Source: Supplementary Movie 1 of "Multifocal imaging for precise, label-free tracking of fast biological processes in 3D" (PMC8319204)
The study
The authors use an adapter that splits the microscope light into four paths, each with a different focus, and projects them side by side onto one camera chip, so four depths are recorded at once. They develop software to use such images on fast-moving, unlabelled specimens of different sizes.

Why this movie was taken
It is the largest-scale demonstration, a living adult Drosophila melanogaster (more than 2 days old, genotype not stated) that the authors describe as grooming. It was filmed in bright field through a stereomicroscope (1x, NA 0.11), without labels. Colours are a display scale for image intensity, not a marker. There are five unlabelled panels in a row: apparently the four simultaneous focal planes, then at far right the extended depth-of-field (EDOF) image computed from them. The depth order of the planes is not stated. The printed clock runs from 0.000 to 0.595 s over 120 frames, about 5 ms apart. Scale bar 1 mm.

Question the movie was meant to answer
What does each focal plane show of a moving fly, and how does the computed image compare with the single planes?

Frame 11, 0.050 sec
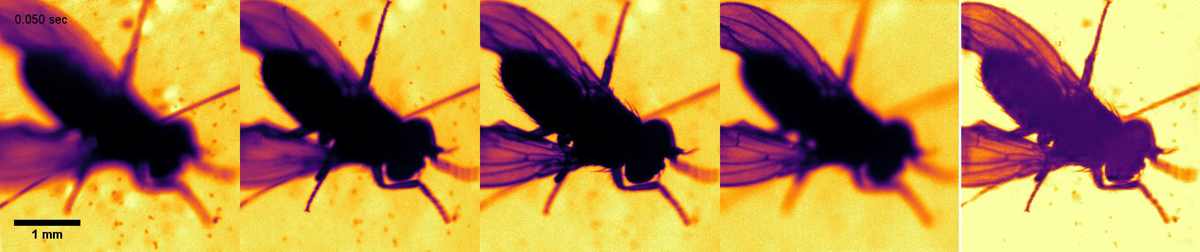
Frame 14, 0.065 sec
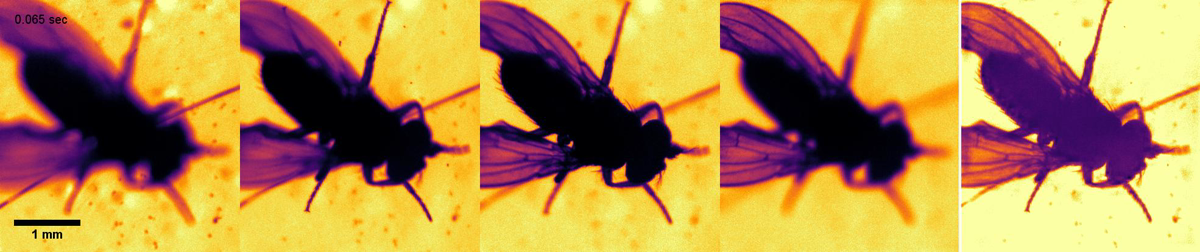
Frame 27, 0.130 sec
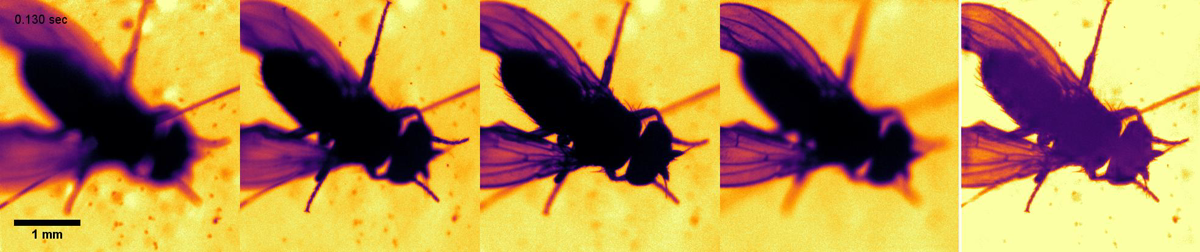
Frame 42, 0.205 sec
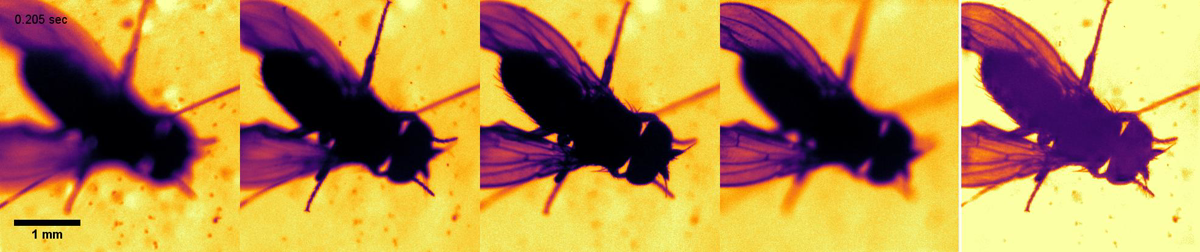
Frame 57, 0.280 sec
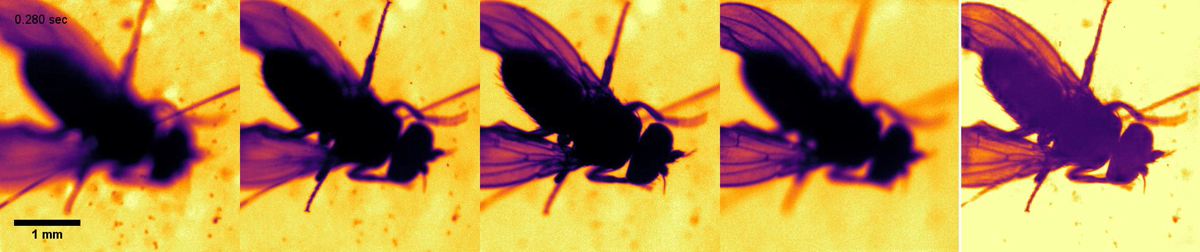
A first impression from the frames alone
The crossing, release, withdrawal and slow-creep sequence seems to repeat about 92 frames (0.46 s) later, a possible super-cycle. Seen: frame 7 resembles frame 99 (light between face and tibia, tarsi fanned). Frame 11 closely matches 103: one tarsus crisp and spread, the partner smeared beside the antenna. Frames 14/106, 18/109 and 24/116 also pair, as both legs withdraw and both antennae come into profile. The match covers order and timing and lasts about 20 frames. My notes reported no steady rhythm because they compared only leg meetings; the shorter clap falls between these repeats. Established: fly grooming alternates faster leg movements within slower sweep and rub bouts. Inference: a slower clock or a stereotyped chain of modules may set the whole sequence. Only one repeat is recorded, and the notes read tarsal crossing differently in the two meetings.

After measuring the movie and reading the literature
Fly repeats one grooming manoeuvre closely, once
In 0.6 s of film, two of one fly's three front-leg releases are followed by nearly the same drawing-back of the legs, 0.46 s apart, while the release between them goes on differently, so a repeated movement is seen but a slow clock is not shown.

A grooming fly brings its forelegs forward over the head until they meet, then separates them. The first reader saw one separation and the slow withdrawal after it return 92 frames (0.46 s) later and proposed a slower clock or a stereotyped chain.

The test that matters most cannot be done: there is one repeat, in one fly, in one movie. Neither a period nor a cause can be established from it.

The return itself is real. Posture similarity is greatest at lag 92 in all four focal panels and 91 in the computed one. It is not merely the slow hold matching itself. Among ten-frame windows with above-median motion, the first and third releases are in the closest 0.15% of 1317 pairs, and the twelve best pairs all have lags of 91-93. With holds left in, however, the six-frame release match is unremarkable (closest 9.8%). The meeting before release aligns too, although the tarsi are mostly parallel in one and fan from a crossing in the other.

The clock reading has a count against it. There are three releases, near frames 9, 77 and 101, spaced about 68 and 24 frames apart (frames). Two of three are followed by the held, creeping posture. The middle one is followed by wide flings and an immediate new sweep and meeting. Over 28 frames the first release correlates 0.52 with the third and 0.05 with the second. Over eight frames, allowing a three-frame shift, the outer-ring values are 0.56 and 0.52, so the opening stroke is largely common and what differs is the continuation. Motion on the inner ring and some time-reversed controls do not favour lag 92.

My reading is a shared opening with at least two continuations, in line with grooming as stereotyped actions in variable order (PMC6594582) and with fast movements nested in slower bouts, uncoupled in spontaneous grooming (PMC8694699). That is an inference. A second possible re-used piece, the flings, matched only moderately. An uneven cycle or a longer phrase is compatible with one repeat, and leg geometry could account for the common opening.

The source paper uses the fly to show the optics: Fig. 1, the text, the Supplementary Information and the Reporting Summary contain no timing of its movements. What remains new is only a 5-ms description of one return in one fly.

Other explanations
1) Clock of about 0.46 s (2.2 Hz): about 5%. For: one lag dominates active pairs. Against: one repeat; middle release of 3 does not give the sequence; intervals 68 and 24 unequal. An uneven cycle with two different releases inside it is not refuted.
2) A longer compound phrase (release, hold, fling, sweep, short meeting, fling, sweep, long meeting) repeated as a unit: about 8%. For: meeting, release and start of hold all align at one lag. Against: less than 1.4 phrases filmed; tarsal arrangement in the two meetings differs.
3) Leg and head geometry forces a similar opening: about 11% as the whole account. For: all three openings are similar over 8 frames when shifted, and reversed matches are high for 16 frames. Against: continuations after the opening differ, so geometry alone does not choose them. It may contribute to the best reading too.
4) Loop, splice or display artefact: about 1%. Clock continuous, no duplicate frames, paired frames differ in detail.

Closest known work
Nearest, opened: PMC8694699. Same: anterior grooming built of repeated sweeps and rubs (5-7 Hz) within bouts alternating at 0.3-0.6 Hz; about 15-17 movements per slow cycle; the two scales uncoupled in spontaneous grooming. Differs: rates over minutes in many flies, not frame-by-frame return of a posture sequence; no 0.46 s level in the passages read. Opened: PMC6594582: distinct stereotyped actions in variable order, bouts about 150 ms to 2 s; the same reading at bout level. Opened: PMC4599031: stereotyped yet flexible antennal grooming; PMC12844901: joint kinematics of sweeps and rubs; neither reports this sequence in the passages read. PMC4233753 (abstract only): stereotyped grooming modes. LEFT AS NEW: only a 5-ms description of one return in one fly, with two continuations after release.

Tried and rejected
Withdrawn from my first version: that the middle release matches 'no better than chance' (it is at the 96th percentile), and that the meeting before release matches only weakly (with motion controlled it is among the best pairs). Loop or duplicate frames: rejected. Hold alone making the stripe: rejected for active windows, although with holds included the six-frame release match is unexceptional (9.8%). Block shuffle, 0 of 2000: breaks ordinary continuity, so it is no test of a clock. Automatic gap angle jumps where legs blur or overlap; not used. Sperm and Hydra lag profiles: uninformative here. A check stopped on a script error and was rerun, corrected, as a check.

